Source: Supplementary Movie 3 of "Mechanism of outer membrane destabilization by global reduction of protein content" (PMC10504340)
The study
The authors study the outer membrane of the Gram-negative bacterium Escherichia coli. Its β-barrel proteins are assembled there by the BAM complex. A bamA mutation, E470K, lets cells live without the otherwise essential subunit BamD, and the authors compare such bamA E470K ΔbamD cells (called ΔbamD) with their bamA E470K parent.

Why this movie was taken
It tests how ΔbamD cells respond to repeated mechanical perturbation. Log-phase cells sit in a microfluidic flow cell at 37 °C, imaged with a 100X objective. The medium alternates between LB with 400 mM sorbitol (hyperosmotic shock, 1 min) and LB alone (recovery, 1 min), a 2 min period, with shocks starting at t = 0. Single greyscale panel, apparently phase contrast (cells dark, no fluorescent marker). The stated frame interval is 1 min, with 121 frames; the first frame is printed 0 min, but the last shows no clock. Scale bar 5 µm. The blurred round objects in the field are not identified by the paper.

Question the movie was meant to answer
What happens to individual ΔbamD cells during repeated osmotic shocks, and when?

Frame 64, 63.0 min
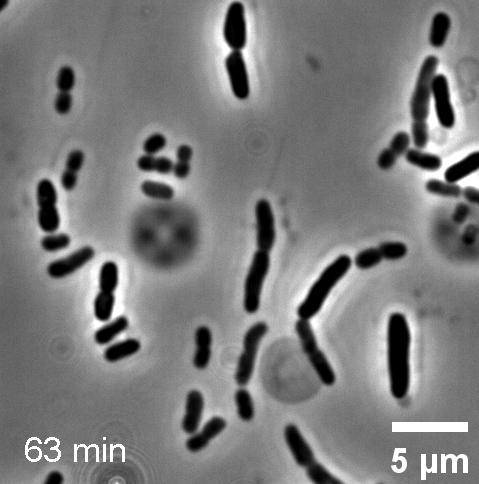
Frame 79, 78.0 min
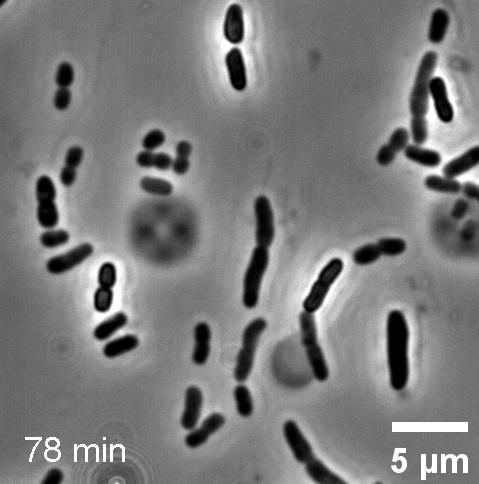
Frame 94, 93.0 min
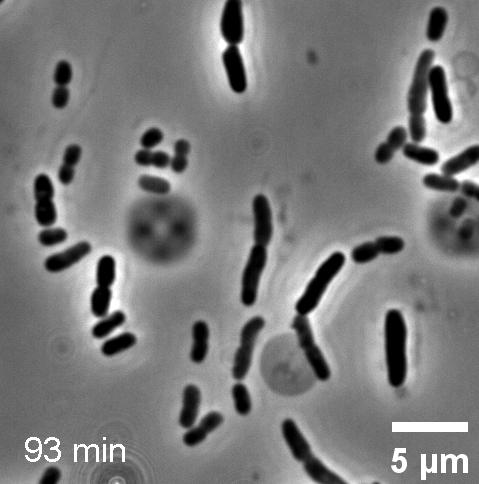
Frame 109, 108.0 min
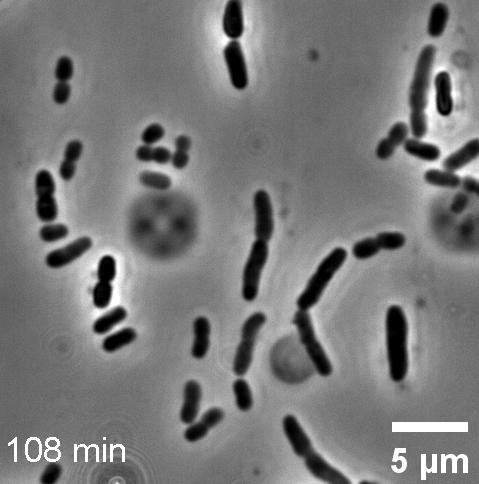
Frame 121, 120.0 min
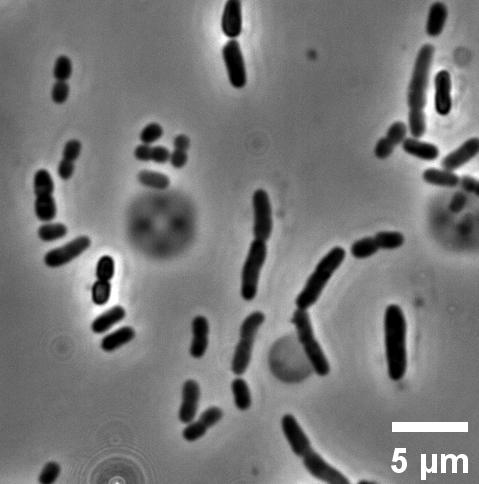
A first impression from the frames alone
Failed cells lock near swollen length, not at their contracted length. Frames: the large cell shortened by just under a quarter in sorbitol at 66 min, yet from 68 min it stays at about 5.4 µm in both media, only some 5% below its swollen length. Other late failures also stay near swollen length. If failure simply removed turgor and the sorbitol length were the wall's rest length, failed cells should be about a fifth shorter. Two inferences are possible. The wall may be compressed below its rest length in sorbitol, pulled in by the shrinking membrane and cytoplasm; the wavy outline of this cell at 44–54 min in sorbitol fits buckling. Alternatively, the breach may pass sorbitol and small ions but hold macromolecules, so colloid-osmotic pressure keeps the wall stretched. Either changes what 'loss of response' means mechanically.

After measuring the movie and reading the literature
Cells that stop responding stay nearly fully stretched
When these weakened E. coli cells stop shrinking and swelling as sorbitol is added and removed, they first stay nearer their swollen length than their shrunken one (16 of 16 cells or pairs measured), and most then shorten slowly; what holds them out is untested.

What could not be tested comes first: no marker here reports pressure, solutes, wall or membranes, so the cause of the effect is inference, and the one prediction I could test failed.

Rods lacking BamD shrink in sorbitol and swell in LB until, one by one, they stop. If failure simply released turgor, and the sorbitol length were the wall's relaxed length, a failed cell should settle at that short length.

It does not. The large isolated cell alternated between 5.52 and 4.28 µm, then settled near 5.3 µm in both media, 4.7% below its swollen length, with width following. Pair27 and the sac kept pulsing, so the medium was still switching. In this one field, 16 of 16 failed cells or pairs with a usable reference settled above the midpoint of their own range, and 13 of 16 lay within 5% of swollen length; the exceptions were 6-10% short. They stood 7-26% above their contracted length. Early failures rest on few reference frames.

The state is not locked. Fifteen of 16 ended below swollen length, and three reached about their sorbitol length. 'Stays at 5.4 µm' is therefore wrong in detail.

The reader's first explanation, a wall compressed and buckled in sorbitol, is weakened. The large cell is smoother in sorbitol (width variation 3.9% vs 7.8%), and the paper's wall-labelled assay finds the detergent-lysed wall at or slightly below plasmolysed length (Fig 4b). That assay used stronger sorbitol and detergent, so it is indirect.

The second, a breach that passes small solutes but keeps large contents, fits better. Failed cells stay dark at first, as does a GFP-negative cell in Fig 2d, which is not visibly shorter. Against it, faster-fading cells did not shorten faster (13 cells, Spearman -0.21, p 0.48). The palest cell did end at its contracted length, and a cell that shed a bleb and paled relaxed early, but these are single cases. Slow wall relaxation, a gelled interior or outer-membrane support remain open.

Leaky, dark, shape-keeping dead E. coli are known after downshock (PMC3869158). New here is length measured against each cell's own swollen and contracted states. The paper plots this experiment only as survival (Fig 4a, S3b). I regard this as a real measurement and a new case of a known kind. Detergent on already failed cells, with a wall label, would separate stored tension from a relaxed or remodelled wall.

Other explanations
Slow relaxation, or altered or newly deposited wall in dying cells, about 20%. For: 15 of 16 end shorter than LB length, over tens of minutes, unrelated to fading. Against: the same walls contracted 10-22% within a minute just before.

Wall compressed below its rest length in sorbitol (the reader's first option), about 15%. For: the cell loses about 43% of its volume in sorbitol, so the shrinking interior may set the length. Against: Fig 4b walls are equal or shorter after detergent; the contour is smoother in sorbitol. Caveat: 1 M sorbitol plus sarkosyl, not failed cells.

Outer membrane holding the wall out, about 10%. For: OM rest length is about 1.1 of turgid length (Fig 4c). Against: ΔbamD OM is soft (small epsilon23), and Fig 5 draws it ruptured after shocks.

Measuring artefact (edge, focus, clipping, drift), about 5%. Against: responding neighbours measured the same way swing by 10-22%; three edge rules agree for the large cell.

Medium exchange failing locally: rejected; pair27 and the sac keep pulsing.

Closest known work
Nearest opened: PMC3869158 (passages): E. coli lacking mechanosensitive channels can lose GFP after hypo-osmotic shock yet stay phase dark, read as retention of ribosomes and large proteins; others become ghosts keeping overall shape. Same: leaky, full, shape-keeping dead cells. New here: each cell's length compared with its own swollen and contracted lengths, and the slow shortening.

PMC10504340 (source, opened): detergent-lysed ΔbamD walls near or below plasmolysed length; shock failures scored only as non-viable.

PMC5509375 (opened, passages): LL-37 permeabilisation of OM, then inner membrane, goes with moderate shortening attributed to osmolyte loss. Differs: peptide, no osmotic reference.

PMC11065075 (opened, passages, preprint): proposes turgor from counterions of ribosomal RNA; plausibility only.

PMC8372035 (opened, passages): 500 mM sorbitol shortens untreated E. coli by ~7%; lysis model.

PMC3325977 (abstract only): volume change in hyperosmotic shock.

The 2018 load-bearing OM paper, recalled, was not available and is not used as evidence.

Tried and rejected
Fading rate as predictor of shortening across 13 cells: no correlation. Buckling of the large cell in sorbitol: the opposite. 'Every failed cell is within 5%': false, 13 of 16. 'Length fixed after failure': false. Residual alternation: zero in the large cell, at most about 1% in others. Dropped: r9, r30, r23 (merged or missing before failure); pair12 halves split badly, so used as one pair; upper cell of the uppermost pair (leaves the field) and pair27 (still responding). pair12's drop may include late merging with a neighbour in its LB reference; not resolved. Sac area before about 70 min unreliable. Large-cell lengths before frame 29 cut by the scale bar.

